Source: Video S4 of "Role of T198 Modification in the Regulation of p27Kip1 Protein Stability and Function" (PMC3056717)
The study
P27 is a cyclin-dependent kinase inhibitor whose last amino acid is threonine 198 (T198). The authors replace this residue with others, in cultured cells and with recombinant protein, and test what the changes do to the protein's stability, cell proliferation and cell motility.

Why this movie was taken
It is one of a set in which human U87MG malignant glioma cells are transfected with EGFP-tagged p27 mutants, plated one day later on fibronectin-coated glass-bottom dishes and followed by time-lapse microscopy. Here the mutant is T198E, in which glutamic acid mimics phosphorylated threonine; this movie is the example for the protein located in the nucleus. Green is EGFP-p27 T198E, over a grey image that appears to be transmitted light. Cells without green are also in the field. Single panel; 63x glycerin objective. The methods give one image every 2 min for 2 h, which fits the 61 frames. No clock or scale bar is visible in the frames supplied.

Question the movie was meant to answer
How do cells with this mutant in the nucleus behave on fibronectin over 2 h, and do they move?

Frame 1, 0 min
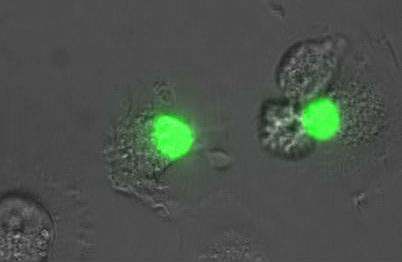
These human glioma cells crawl by gripping fibronectin through integrins, pushing out actin-rich lamellae and contracting their rear with RhoA-driven myosin. p27 could touch this system from two places. In the nucleus it binds cyclin-CDK complexes and restrains cell-cycle entry. In the cytoplasm, other work shows its C-terminal half can limit RhoA, which in some cells favours motility, and can bind stathmin, blunting its microtubule-destabilizing activity and restraining migration; T198 phosphorylation can regulate the stathmin binding (PMC6442415). T198E puts a permanent negative charge there, so the movie asks how cells behave when this mimic sits in the nucleus, largely away from the cytoskeleton.

At the start, two cells hold EGFP-p27 T198E in compact, sharply bounded nuclei, with little signal over their granular cytoplasm. The nuclear signal looks saturated, so a small cytoplasmic pool cannot be excluded. Both cells have attached and spread. One has its nucleus beside an off-centre mass of granular organelles, with a ridged, probably ruffling margin on the far side, suggesting polarity but not yet movement. The other spreads away from two thicker, rounded cells without visible EGFP, which press against its nuclear side and appear less spread. Those contacts could themselves constrain or push it.

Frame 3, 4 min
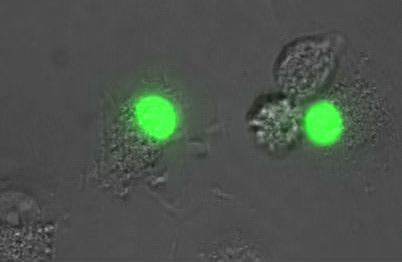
The cell without close neighbours is already moving its nucleus, so nuclear p27 T198E does not prevent rapid internal movement. The nucleus shifts steadily by over half its own diameter, while the granular organelles stay nearly in place and end up more behind it. Part of the shift is therefore nuclear repositioning, probably by actomyosin and microtubule motors, rather than whole-cell crawling. A small oval body on the organelle-poor side follows, perhaps trailing cell material. The ridged margin breaks into smaller folds beside a thin thread, possibly a retraction fibre. Because the nucleus moves away from that margin, my earlier hint that it was the front looks doubtful, although a focus change may exaggerate its remodelling.

The other expressing cell barely moves. The lower rounded neighbour backs away and opens a gap beside its nucleus, mainly through the neighbour's own shape change, so that contact was weak. EGFP-p27 T198E stays nuclear in both expressing cells.

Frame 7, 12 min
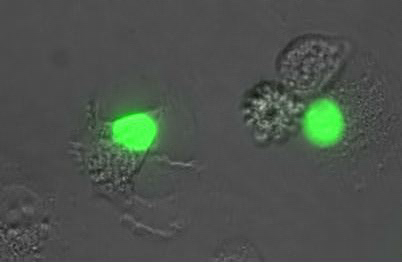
The cell without close neighbours reverses its nuclear movement. The nucleus drifts on only briefly, then turns back toward the organelle mass, moving fastest between 10 and 12 min. The organelles now shift the same way, so cell-body translocation probably contributes, although net migration is not yet established. Past the organelles, the cell spreads a thin lamella, whose ruffling edge lies further out by 10 and 12 min, probably through Arp2/3-driven actin assembly. The ridged margin may thus be a leading region after all. Another ruffle appears beside the nucleus, so protrusion is not confined to one front. The oval body soon vanishes and was more likely a transient fold than trailing material.

The nucleus becomes wedge-shaped between taut-looking edges, with a pointed process behind it, suggesting actomyosin tension against remaining adhesions. EGFP-p27 T198E remains mainly nuclear during this remodelling; faint lamellar haze could be cytoplasmic protein or glow.

The other expressing cell stays put. Its rounded neighbour touches it again, then shifts with a lobed, possibly blebbing surface.

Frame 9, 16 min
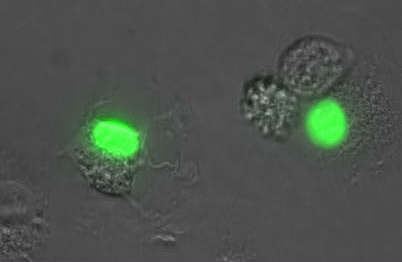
The cell without close neighbours is drawing its body together, and its nucleus is being pulled along the edge of the organelle mass. The nucleus shifts by about two-fifths of its length, faster before 14 min than after. The pointed process beside it disappears by 14 min, consistent with that adhesion letting go, but the cell edge on the nuclear side does not relax: it straightens into a steep, high-contrast border, and the nucleus changes from a wedge to a tilted, narrower oval lying flat against it. That suggests a taut actomyosin border squeezing the nucleus, so tension has probably been redistributed rather than lost. The organelles gather into a denser mass with a sharp, probably thicker rim but hardly travel, so I overstated cell-body translocation at 12 min: this is mainly compaction and nuclear repositioning.

The long ruffle beyond the organelles breaks up by 14 min, leaving a small outer fold and a narrow strand to the cell body at 16 min, so that lamella is probably withdrawing. Small ruffles persist on the side the nucleus is leaving, so the cell still lacks one stable front.

EGFP-p27 T198E stays mainly nuclear throughout. The other expressing cell barely moves, while its lobed neighbour smooths and a gap opens between them.

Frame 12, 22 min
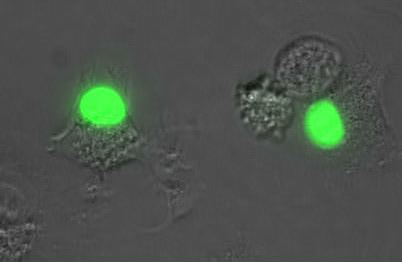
The cell without close neighbours now moves its whole body. The nucleus and organelle mass barely shift until 18 min, with the steep, taut border still lying along the nucleus. By 20 min that border has gone and the nucleus bulges outward past where it lay, then nucleus and organelles move the same way, fastest between 20 and 22 min, with the nucleus leading. Unlike the earlier compaction, this is cell-body translocation, though it could still reverse. The side that was taut and concealed no lamella has become the leading side: a small ruffle stands ahead of the nucleus at 20 min and fine ridges at 22 min, suggesting a lamella pulling there, although they could be older anchored fibres. At the other end, a thin lamella with a curved edge reaches out beyond the organelles at 20 min, so the withdrawal I inferred at 16 min was not final. By 22 min it is collapsing into folds while the organelle mass narrows to a point with a short tail. Actomyosin contraction and adhesion release at this new rear probably help drive the jump.

The nucleus rounds up, consistent with release from the border that flattened it, and EGFP-p27 T198E stays nuclear. Nuclear p27 T198E therefore does not block rapid body movement. The other expressing cell barely travels, while its nucleus elongates slightly and its lower neighbour becomes lobed again.

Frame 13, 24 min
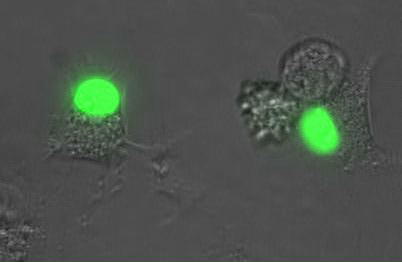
The cell without close neighbours keeps translocating the same way, so the jump at 22 min did not reverse at once. Its nucleus and organelle mass advance together by about a quarter of a nuclear diameter, and the pointed rear flattens into a smooth, slightly concave edge, consistent with cortical myosin contracting between remaining adhesions. The folded lamella behind collapses further, leaving a compact fold and a thin strand at the cell's corner, probably a retraction fibre on fibronectin. A straight edge beside the nucleus suggests tension along the travel axis, but no broad new lamella is clear ahead, so rear retraction is the better-supported contributor to this step.

The other expressing cell is no longer static: its free margin pulls inward into a taut concave arc, while its nucleus shifts away from that margin and stays elongated. Contraction probably contributes, although the upper rounded neighbour also shifts toward this cell and may push it. EGFP-p27 T198E remains nuclear in both cells.

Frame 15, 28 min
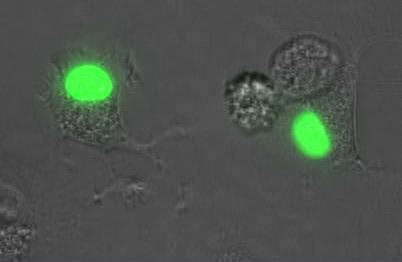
The cell without close neighbours keeps translocating, and it now shows protrusion at the front as well as retraction at the rear. Its nucleus advances by roughly another third of its diameter, fairly evenly through both steps, and the organelles follow. Folded, probably actin-rich ruffles emerge around the forward nuclear side by 26 min and flank it by 28 min, so rear retraction no longer looks like the only visible contributor. Behind, one tethered corner pulls in and the edge narrows, consistent with adhesion release under myosin tension. A long strand remains attached, while the remnants of the old lamella keep refolding.

The other expressing cell narrows as its free margin draws toward its nucleus, faster after 26 min, suggesting continued contraction. Its lower neighbour rounds and separates further, making a push from there unlikely. Much of this group's shared sideways shift may be field drift, so I would also hold my 24 min suggestion of a push by the upper neighbour more loosely. EGFP-p27 T198E stays nuclear in both cells.

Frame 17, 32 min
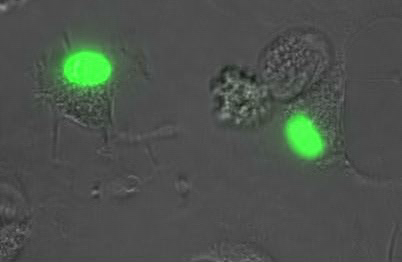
The cell without close neighbours keeps crawling the same way, and its rear now visibly peels off the fibronectin. The nucleus advances by up to a third of its width, mostly before 30 min, while the rear edge of the organelle zone follows through both steps. Two straight threads trail from its rear corners along the travel axis. They are probably retraction fibres still held by integrin adhesions while myosin pulls the cell body away. The older branched strand seems to lie apart from the body, so that tether may have let go.

Beside the nucleus, the ruffles sit further out, and a straight ridge appears ahead, suggesting a widening lamella under tension, though glow hides part of it.

The other expressing cell's free margin draws further toward its nucleus, still a taut concave arc, consistent with continued contraction. Its lower neighbour becomes lobed again, and the upper one lengthens. EGFP-p27 T198E stays nuclear in both cells, so the same nuclear localization accompanies quite different motility.

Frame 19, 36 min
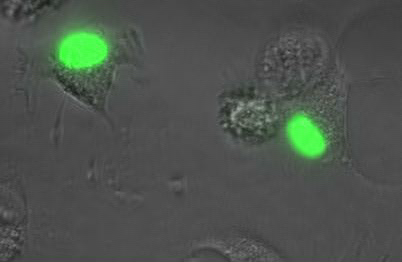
The cell without close neighbours speeds up as its rear lets go unevenly. Its nucleus advances by roughly half its short diameter, most of it after 34 min, and the organelle zone tapers behind a slanted, taut edge. One rear corner pulls far in, its old tether thickening at the far end. At the other, the splayed foot present at 34 min is gone by 36 min, leaving a short curved tail, so that adhesion has probably released or torn under myosin tension. A focus change may hide thinner remnants. Ruffles stand further out on one flank and fold up on the other, consistent with a broad, active lamella. A dark, rounded cell without EGFP moves into view ahead and may soon obstruct it.

The lobed neighbour shifts back toward the other expressing cell's nucleus, mostly by 34 min, reversing its earlier separation. That nucleus barely responds and the free margin stops retracting, so contraction has paused there. EGFP-p27 T198E stays nuclear in both cells.

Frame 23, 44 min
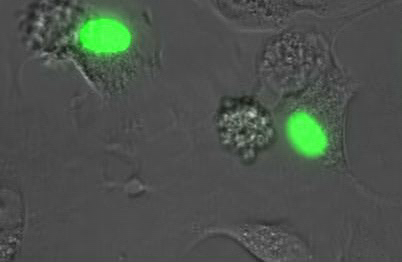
The cell I have been calling isolated meets the dark, rounded cell and turns, so it is no longer without close neighbours. Its nucleus advances along the old course until 38 min, nearly stalls by 40 min as the dark cell closes in, then moves sideways away from it through 44 min, with the organelles following. This resembles contact inhibition of locomotion, although a physical push or an already biased front could also turn it. Ruffles stand further out on the flank it now moves toward, consistent with actin assembly there, while the edge facing the dark cell becomes straight and taut.

At 40 min one rear corner is drawn into a taper, so the adhesion I thought released by 36 min probably still held. By 42 min a wavy, apparently slack thread trails there and is lost by 44 min, suggesting release.

The lobed neighbour backs off, nears the other expressing cell's nucleus at 42 min, then withdraws; that nucleus barely moves. EGFP-p27 T198E stays nuclear in both cells, even during turning.

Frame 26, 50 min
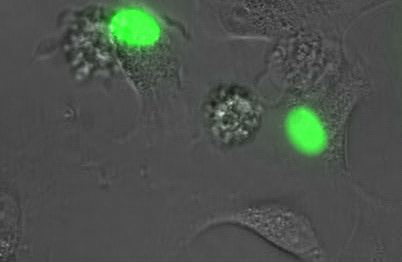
The turning cell keeps crawling, but it does not escape the dark cell. Its nucleus moves more than half its length along the new sideways course, slowing a little with each step, and the organelles follow. The dark cell lags until 46 min, then moves the same way at least as fast and stays pressed against the nucleus and taut edge. This weakens my contact-inhibition reading, since repelled cells usually separate. A push, adhesion between the two, or pursuit by the dark cell fits better. The dark cell's lobes change shape, suggesting blebbing, and a thin process trails behind it by 50 min.

Ruffles advance ahead of the expressing cell and fold up strongly by 50 min, so its own actin-driven front probably contributes. Its rear tip still trails a thin curved thread, probably a retraction fibre.

The other expressing cell's nucleus stays put while its lobed neighbour rounds up and backs slightly away, so this contact still does not move it. EGFP-p27 T198E remains nuclear in both cells.

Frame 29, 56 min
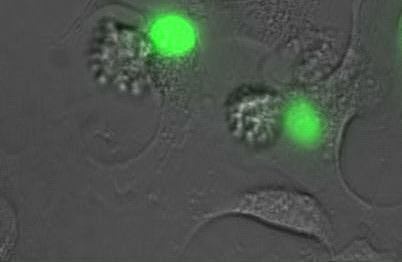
The turning cell keeps translocating sideways with the dark cell, but stays anchored to the fibronectin by a thin sheet on its organelle side. Its nucleus advances about three-quarters of its length, fastest from 52 to 54 min, and the dark cell keeps pace in contact, which supports shared movement, pushing or adhesion over repulsion. The thread I called a retraction fibre now continues into a broad concave arc, so it was more likely the tensed margin of this sheet, held between adhesions. A fold lifts within the sheet at 54 min, probably actin-driven ruffling, and by 56 min granules are strung out into it, suggesting that it remains connected to the cell body.

The other expressing cell starts to spread again on the side it had contracted: a ruffled, granular lamella pushes out past one end of its taut concave margin, beside the upper neighbour. Its nucleus creeps the other way by about a fifth of its diameter, at a similar pace whether the lobed neighbour nears it (52 min), backs off or presses close (56 min), so the contact does not obviously drive it. EGFP-p27 T198E stays nuclear in both cells. The dimmer, blurred nucleus at 56 min coincides with a shift of focus toward thin cell edges, so it is not evidence of degradation or export.

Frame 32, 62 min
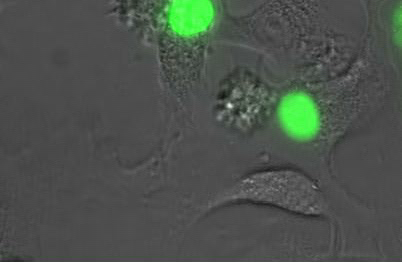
The travelling cell keeps moving with the dark cell and now gathers in its rear. Its nucleus advances a little over half its diameter in fairly even steps, while the loosely strung granules draw into a dense wedge by 58 min. By 62 min that wedge is narrower and straight-sided, tapering into thin strands, consistent with myosin contraction and stepwise adhesion release. The sheet's concave margin shrinks to a small folded remnant still joined by a strand, which supports its connection to the cell body, although refocusing after 56 min may exaggerate the compaction. The dark cell stays in contact, favouring shared movement over repulsion. Ahead, the nucleus comes close to a spread cell without EGFP, a possible new obstacle.

The other expressing cell keeps re-spreading: granular cytoplasm fills out beyond its old taut margin, whose concave arc shortens. Its nucleus creeps on in the opposite direction by about another fifth of its diameter while the lobed neighbour presses on it at 58 min and then backs off, opening a gap by 62 min. That nucleus is sharp and bright again by 58 min, confirming that its dimming was a focus effect. EGFP-p27 T198E stays nuclear in both cells, and a third EGFP-positive nucleus comes partly into view at the edge of the field.

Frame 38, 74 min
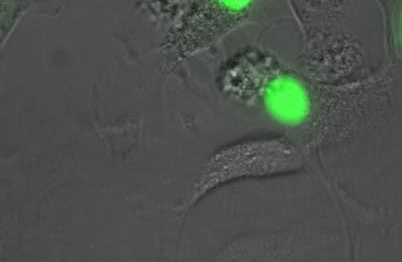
The travelling cell keeps crawling, and its rear tapers to a point before being drawn along behind the nucleus. The nucleus moves sideways until about 70 min, then mostly out of view, bending its course near the spread cell without EGFP. Contact could be steering it, but its front can no longer be followed. The organelle wedge swings round behind a straight, slanted edge, consistent with myosin tension between adhesions, and the dark cell stays pressed alongside. The remnant I described as shrinking at 62 min re-spreads into a cornered sheet by 68 to 72 min, so it probably still assembles actin while tethered. It fades by 74 min, through withdrawal or a focus change.

The other expressing nucleus continues its slow shift toward its lobed neighbour's side, now by nearly half its diameter in 12 min. That neighbour touches it at 66 min, backs off, then presses close again by 74 min. The nucleus moves through all these phases, and toward the neighbour, so internal pulling or cell crawling fits better than a push. Its granular cytoplasm meanwhile spreads broadly on the opposite side, replacing the old concave margin, so much of this could be nuclear repositioning in a re-spreading cell. EGFP-p27 T198E stays nuclear in both cells wherever visible.

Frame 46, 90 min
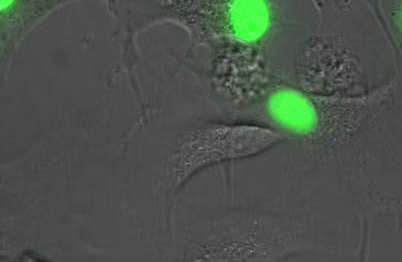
The travelling cell doubles back, and the other expressing cell reverses too. The travelling nucleus re-enters view and moves toward the other EGFP nucleus by roughly three-quarters of its diameter, fastest between 84 and 86 min, then pauses against the lobed, granular neighbour between them. Its organelles do not follow but shift from behind the nucleus to its flank, so this is at least partly nuclear repositioning, probably by actomyosin and microtubule motors, rather than clear whole-cell reversal. On the organelle side, a smooth concave edge stretches by 80 to 82 min from the cell body to a cornered sheet and persists, suggesting contractile tension between adhesions. The sheet lies more than a nuclear diameter nearer the cell than the one that faded at 74 min, where a ruffle rose at 76 min, so it is probably a new protrusion, or the old one drawn in. It then narrows into branched strands.

The other expressing nucleus creeps on until 78 min, pauses, and after 84 min turns back, moving about two-fifths of its diameter away from the granular neighbour with increasing speed and becoming a narrower oval. The gap there by 88 min opens mainly because the nucleus leaves. The elongated cell below tapers to a point, probably retracting that end. EGFP-p27 T198E stays nuclear in both cells; another EGFP cell at the field edge shows more signal around its nucleus, perhaps a cytoplasmic pool.

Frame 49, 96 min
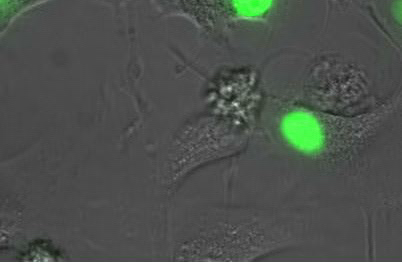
Both expressing cells move apart, each away from the granular neighbour between them. The travelling cell reverses again: its nucleus leaves the neighbour and slides largely out of view, fastest after 94 min. Its concave edge draws in toward the tapering organelles, a second smooth arc appears under the nucleus, and the old branched strands become beaded, consistent with contraction and failing adhesions. The 84 to 88 min doubling back was therefore only a brief excursion.

The granular neighbour, the same lobed cell that has sat beside the other nucleus since the start, tightens into a sharply bounded, probably thicker body, travels as one unit toward the elongated cell and overlaps its end by 96 min, trailing a thin process. The elongated cell blunts and withdraws its tip before the overlap, so contact there did not start the retraction.

The other expressing cell keeps going on its reversed course: its nucleus shifts steadily by about half its length, with its granular cytoplasm, so this is now body movement rather than nuclear repositioning alone. The upper neighbour follows in contact, so pushing could add to crawling. EGFP-p27 T198E stays nuclear.

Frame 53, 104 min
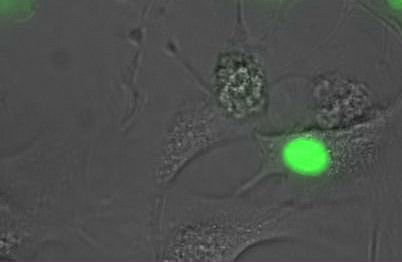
The EGFP-p27 T198E cell remaining in view now clearly crawls and pulls in its trailing side. Its nucleus advances by about half its length away from the upper neighbour, slowing briefly after 100 min, and turns crosswise as its long axis aligns with the straightening rear margin. The end facing the elongated cell narrows to a sharp corner, with a strand that becomes distinct at 100 min and thickens by 104 min, consistent with myosin tension against remaining adhesions. The upper neighbour follows roughly two-thirds to three-quarters as far while staying in contact, so a push could contribute but does not account for the taut, retracting corner.

The granular neighbour retreats from the elongated cell toward the departing travelling cell until 102 min, then slips back slightly. Now clear of both bright nuclei, it shows a weak diffuse signal of its own, from low expression or autofluorescence of a thick cell. At 98 min a pointed bridge links it to that cell's tapering rear, thinning into a taut thread as the nucleus leaves view, so traction through this link may have tugged the neighbour. EGFP-p27 T198E stays nuclear in the crawling cell throughout, with possible faint cytoplasmic haze in the taut corner.

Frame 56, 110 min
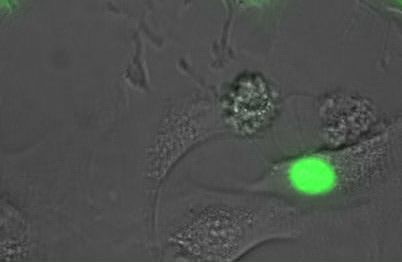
The EGFP-p27 T198E cell in view keeps crawling on the same course until 108 min, then begins to veer, and it continues to peel its rear from the fibronectin. Its nucleus advances steadily by a little under half its length. The rear corner beside it pulls in mostly by 106 min, and the thick strand then broadens into a sloping thin margin, consistent with adhesion release and easing tension. The upper neighbour now follows almost as far while staying in contact, so pushing or cell-cell adhesion is harder to discount than at 104 min.

The granular neighbour reverses toward this cell, fastest from 106 to 108 min. Its side facing the departed travelling cell is drawn out and jagged at 108 min. By 110 min it is rounded, and the link ends in frayed tips beyond a gap. The link has probably torn or detached under tension, although focus could hide a fine remnant. The elongated cell withdraws slightly, widening its concave margin.

EGFP-p27 T198E stays nuclear throughout.

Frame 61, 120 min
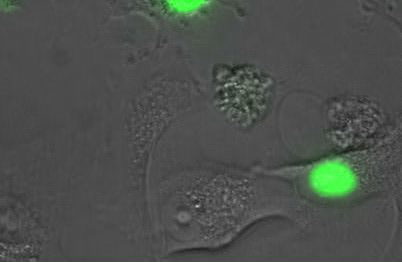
The EGFP-p27 T198E cell fully in view turns almost at a right angle and keeps crawling. Instead of moving away from the upper neighbour, its nucleus now runs alongside that contact toward its own granular cytoplasm, steadily, by nearly half its length, with the rear corner directly behind. The upper neighbour follows less than half as far, weakening the push I found harder to discount at 110 min. A spread cell without EGFP has come up beside the old path, so contact could be steering the turn, as could the remaining rear adhesion. The sloping rear margin folds into a blunt tip at 118 min, then draws into a knobbed thread by 120 min, consistent with adhesion release and renewed myosin tension.

An EGFP nucleus, presumably the travelling cell's, re-enters view and moves sideways by more than its own diameter, fastest from 114 to 116 min, opposite to the other cell. The frayed strands behind it shorten and disappear, probably withdrawn or torn free, while a curved, ruffle-like edge appears on its advancing side. The granular neighbour shifts only back and forth, without a renewed link.

EGFP-p27 T198E stays mainly nuclear. Over 2 h, its nuclear presence was compatible with extensive movement, though without a control this movie cannot show whether it changed speed.

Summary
Glioma cells crawl by coupling actin-driven protrusion, integrin grip on fibronectin and myosin-driven rear retraction; the frames show the protrusions, taut edges and retractions, while those molecular roles are inferred. EGFP-p27 T198E stayed predominantly nuclear in the two cells followed. The cell without close neighbours first repositioned its nucleus and compacted its organelles (0 to 16 min), ending with the nucleus flattened against a taut border. That border gave way between 18 and 20 min and the whole body moved off on that side, peeling its rear from the substrate. From 40 min it turned beside a dark, rounded cell without EGFP and the two travelled together. It partly left view around 74 min, came back toward the other expressing cell by 90 min, then reversed; its identity is less certain after leaving view. The other expressing cell mainly contracted its free margin from 24 to 32 min and travelled little at first. From about 48 min it re-spread on that side while its nucleus crept the opposite way. It reversed at 84 min, crawled clearly until the end and turned sharply near 110 min, finishing with a taut rear thread, after intermittent contact with rounded neighbours.

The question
The movie answers partly. It shows that cells with predominantly nuclear T198E can ruffle, contract, turn and crawl on fibronectin. The first cell's nucleus lay about two nuclear diameters from its start by 24 min, with its organelles following from 18 min, and it turned by 44 min. The other stayed within about half a nuclear diameter of its starting place at 44 min but shifted nearly two between 90 and 120 min. In a companion movie (Video S3), two cells with cytoplasmic T198E lay within about one nuclear diameter of their starts after 2 h, and its legend reports nearly blocked motility, which fits a role for location. This is suggestive only: few cells were followed, expression level was not matched, field drift is possible, and the saturated nuclei could hide a small cytoplasmic pool. How cytoplasmic T198E would act is not visible here; the legend of Video S5 reports rescue by stathmin.

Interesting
First, the nucleus and organelles sometimes moved separately (4, 16 and 84 to 90 min). This could reflect active nuclear positioning before or during turns. I am fairly confident of the separation, not its mechanism. Labelling nuclei, centrosomes and membranes while inhibiting myosin, dynein or LINC-complex connections would test it.

Second, the travelling cell and the dark cell moved together in contact from about 44 to 74 min rather than separating. Adhesion, pushing or pursuit could explain this. I am confident of the shared movement and unsure of the cause. Junction imaging, traction-force microscopy and laser separation could distinguish them.

Third, the remnant behind the travelling cell shrank, then re-spread by 68 to 72 min. A tethered fragment may keep assembling actin with little cell body attached. My confidence is low to moderate, because focus changed and its connection was not always visible. Membrane and F-actin reporters, z-stacks and laser cutting of the tether would test its continuity and autonomy.

